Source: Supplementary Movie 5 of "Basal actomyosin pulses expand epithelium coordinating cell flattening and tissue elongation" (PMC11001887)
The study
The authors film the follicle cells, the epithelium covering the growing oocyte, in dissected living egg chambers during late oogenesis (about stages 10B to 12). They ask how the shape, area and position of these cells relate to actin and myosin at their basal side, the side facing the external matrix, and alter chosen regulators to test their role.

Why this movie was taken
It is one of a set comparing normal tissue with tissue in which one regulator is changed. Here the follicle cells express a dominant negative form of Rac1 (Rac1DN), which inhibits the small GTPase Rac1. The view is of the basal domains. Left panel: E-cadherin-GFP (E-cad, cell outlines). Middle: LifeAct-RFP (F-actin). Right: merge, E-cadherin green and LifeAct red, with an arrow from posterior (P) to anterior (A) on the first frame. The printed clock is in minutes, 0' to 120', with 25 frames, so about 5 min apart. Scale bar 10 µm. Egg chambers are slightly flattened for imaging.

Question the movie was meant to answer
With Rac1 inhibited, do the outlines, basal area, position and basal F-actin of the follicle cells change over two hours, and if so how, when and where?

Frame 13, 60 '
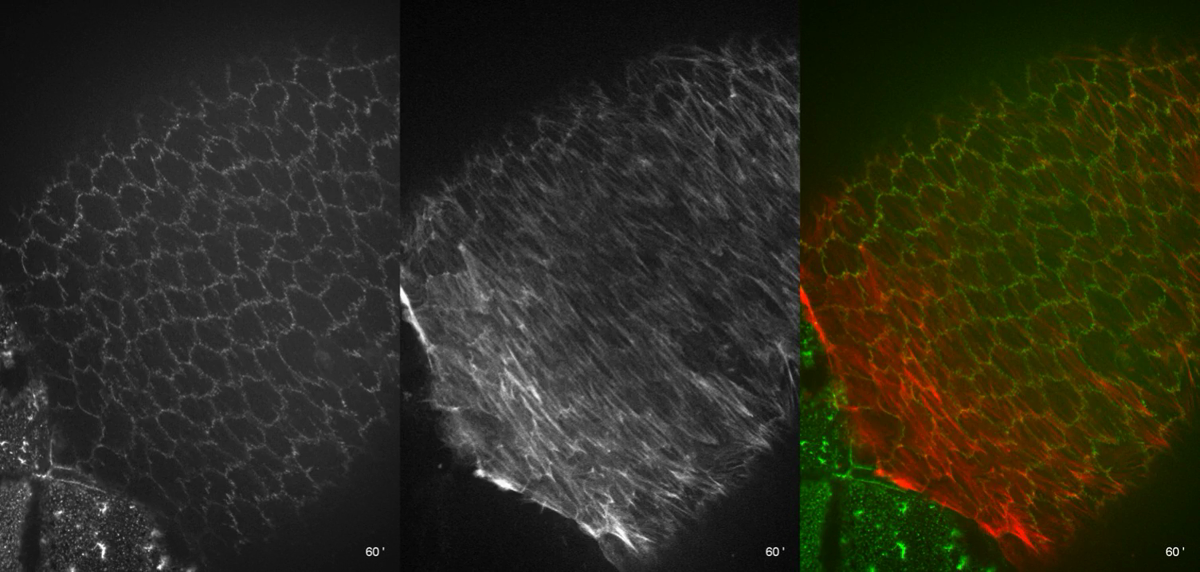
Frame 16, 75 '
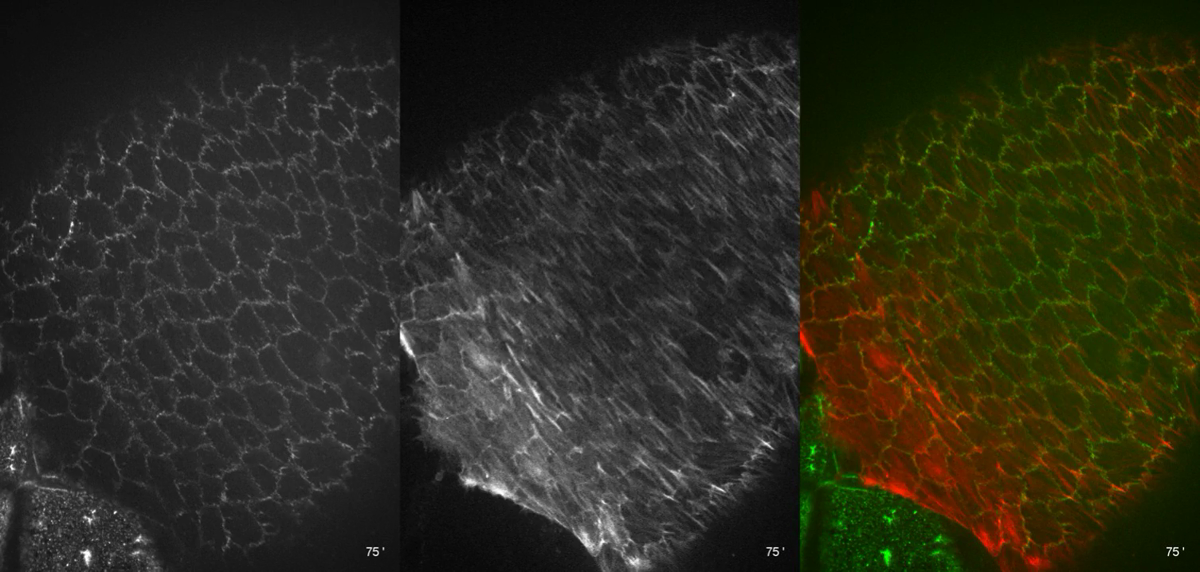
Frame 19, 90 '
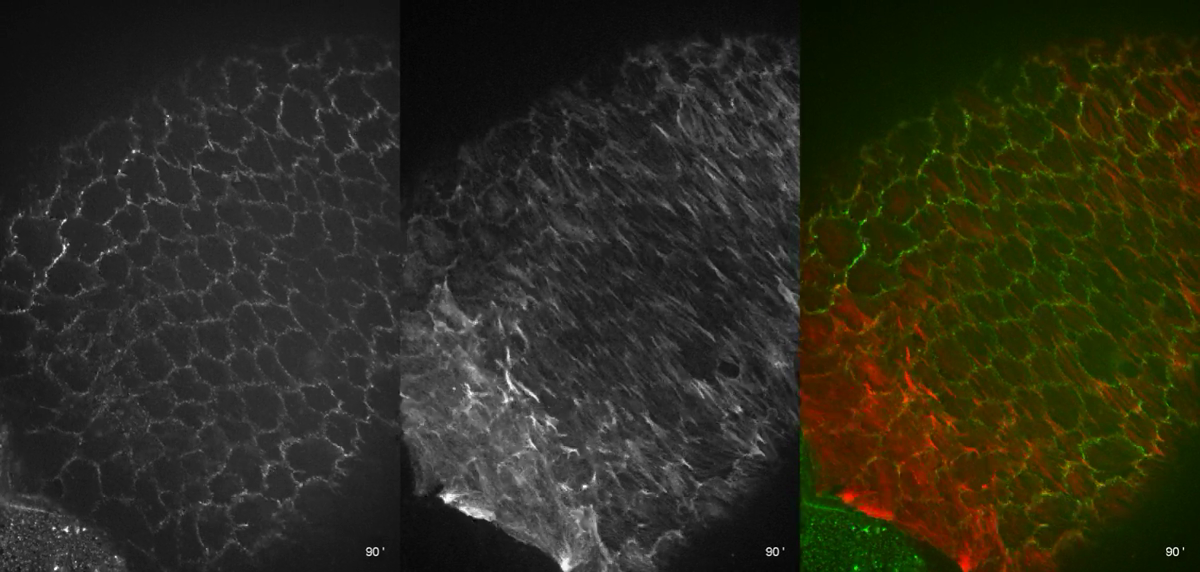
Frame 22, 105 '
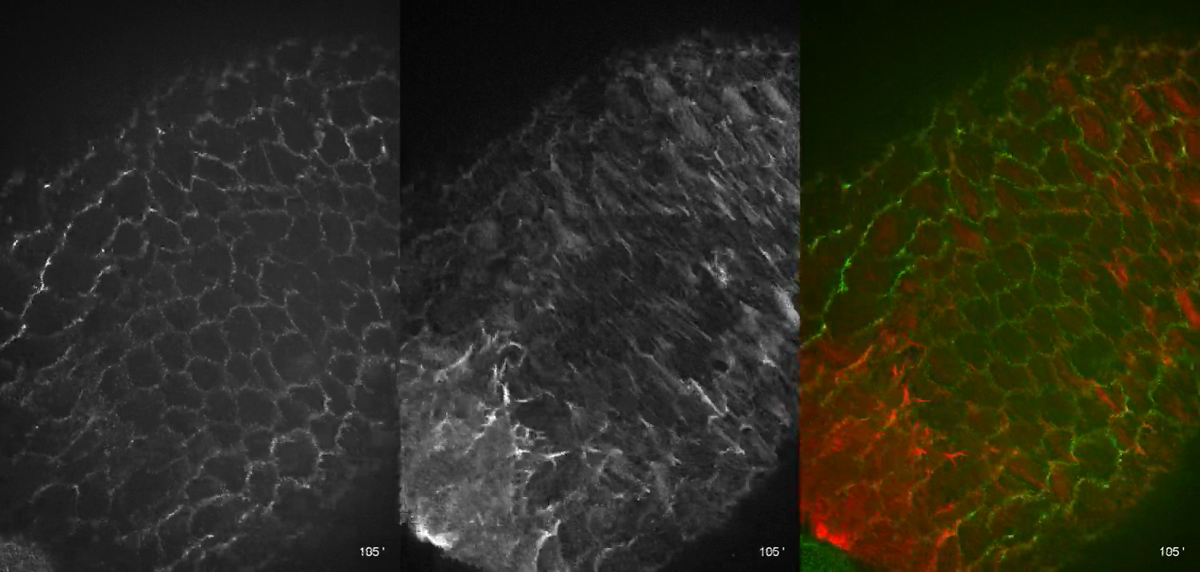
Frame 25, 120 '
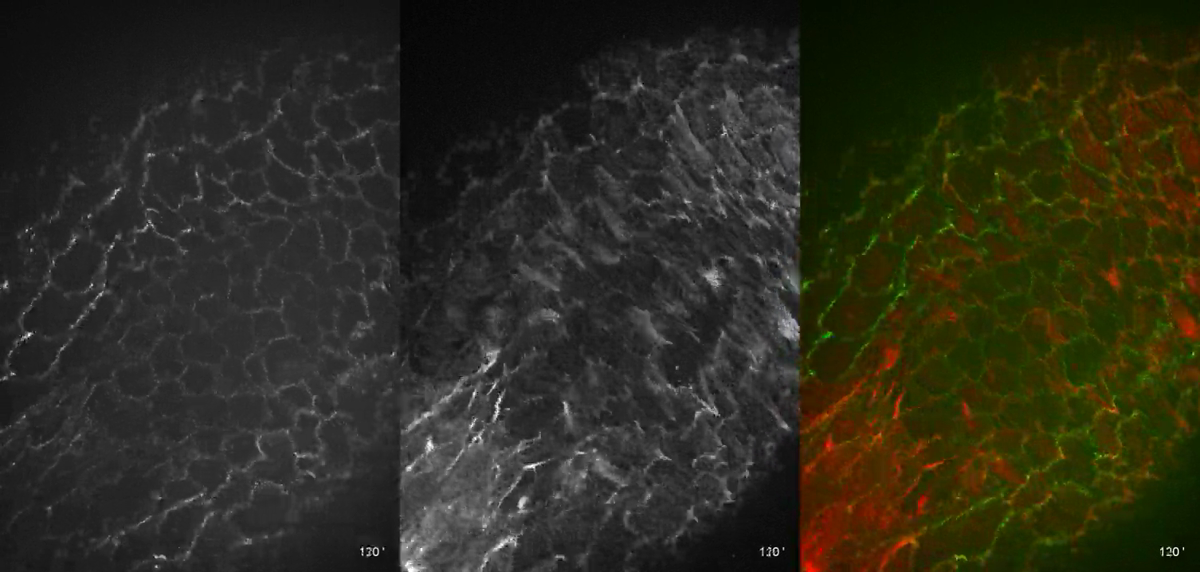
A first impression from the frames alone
A persistent sharp cellular boundary separates two F-actin states and coincides with where displacement drops. Seen: the bright front zone, present as a gradient at 0', acquires a step-like edge by 90-105', with meshwork on one side and dim cells on the other. The front advances about 14 µm over 90-105' while central cells move about 2 µm. Inference: the boundary could be a fate border, such as centripetal cells against main-body cells, where strain concentrates. Different transgene expression could produce the intensity step but would not by itself explain the structural difference.

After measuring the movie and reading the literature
Bright front patch gains an edge late
In one Rac1-inhibited egg chamber, cells near the nurse cells were already brighter in the actin marker at the start and became more distinct as the cells behind them dimmed, but the drop in tissue movement lines up with that edge only briefly and in places, and the marker itself is driven by a cell-type-patterned enhancer.

What cannot be settled comes first. The movie has no fate marker, no second actin label, no measure of Rac1DN level and a single plane, from one egg chamber. The proposed cause, a fate border that concentrates strain, is therefore untested, and the movement data mostly go against it as a general rule.

What is seen is a bright front zone next to the nurse cells. It is already brighter at 0'. At 90-115' the inside/outside LifeAct ratio is 1.5-1.7, without a matching step in mean E-cadherin. I carried 11 neighbouring rows of tissue points back to 0'. The ratio had risen in 9/11 rows at 5 µm from the edge, 11/11 at 10 and 14 µm, and 10/11 at 19 µm, from about 1.2 to 1.5-1.8. The zone dimmed by 17% and the tissue behind by 40% (44 tracks each). So a gradient became more distinct by loss behind it. I could not measure the width of the edge reliably.

The structural contrast is weaker than described: fibre alignment is lost on both sides of the edge, out to 19 µm each way.

Movement was tested at sites around the border. The steepest fall lies within 4 µm of it at 19/30 sites at 90-105', against about 12 by chance; but at 16/38 before and 9/21 after, close to chance. Sites are not independent. Dim tissue on the upper-left flank moves 10.8 µm in 15 min, as fast as the bright front, while the centre moves 1.7 µm. Tissue streams past a slow island. The paper already describes dorsal-central cells that do not spread; that this is the same island is my inference. In wild type, Rho1DN and Talin RNAi, LifeAct and movement are unlinked, though views are not matched.

The reporter matters. It is slbo::LifeAct-RFP, and slbo-Gal4 is described as active in border, posterior and centripetal cells. Some initial brightness may be expression. A fixed difference cannot make the tracked ratio rise, but changing expression, thinning or depth could; E-cad fine contrast also falls near the edge.

My reading, about 60%: an ordinary front domain made more distinct by LifeAct loss behind it, overlapping by position with flow around a known island. Opened panels with Rac1DN (Figs 3, 4, Supplementary Fig. 8) show no LifeAct front edge. What remains new is a rising ratio in one egg chamber, so interest is low.

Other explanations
These overlap, so the figures do not sum to one.
1. Fate border (centripetal against main body) where strain concentrates: 12%, lowered. For: 19/30 sites within 4 µm at 90-105' (about 12 by chance), and one band where the peaks meet after 90' (31, 38). Against: chance level at 80-90' (16/38) and 105-120' (9/21); movement nearly continuous (>0.8) at 10-16 sites per interval; no fate marker.
2. Transgene-expression step alone: 15%. For: slbo enhancer, floor step. Against: ratio changes in tracked rows.
3. Focus, depth or flattening as main cause: 15%. For: E-cad fine contrast falls near the border (0.104 to 0.070 at 10 µm inside, 0.094 to 0.060 at 10 µm outside), and the patch loses fibres as if cut at another depth (31). Against: it falls on both sides, and E-cad mean is equal (26). A single plane cannot exclude it.
4. Rac1DN-specific behaviour: 10%. For: highest LifeAct-movement correlation here (0.42). Against: n=1 per genotype, unmatched views.
5. Uneven Rac1DN level: untestable; the paper mentions escapers and weak/strong phenotypes (15).

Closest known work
Nearest: PMC11001887 (source, opened): non-spreading dorsal-central cells with spreading flanks, and F-actin differing between wave and no-wave areas. Left as new: only that, in this one Rac1DN egg chamber, the front/behind LifeAct ratio rises from about 1.2 to 1.5-1.8 over 100 min. PMC10112906 (opened, passages): leading centripetal cells ingress, following columnar cells move to the anterior and around the corner; specific gene expression in two or three rings of anterior columnar cells through Notch-C/EBP. Same front domain and flow; no basal LifeAct edge in the passages read, not Rac1DN. PMC7589894 (opened, passages): slbo-Gal4 active in border, posterior and centripetal follicle cells; explains a possible reporter bias, but is a different transgene.

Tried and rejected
Edge-width fitting: rejected as unstable (21, 26). Row-wise search for the step over time: not used as evidence of emergence, as it picked other places in early frames; tracked rows used instead (26, 38). 'Movement drops at the edge' as a general rule: rejected (31, 38). Clean structural step: rejected (31). Saturation and duplicate frames: excluded (11). LifeAct-channel tracking: used only as a check; same flow pattern, less reliable where fibres reorganise (16). Six literature searches found no report of this edge (19, 20, 27, 28, 32, 35); they cover titles and abstracts of open papers only.

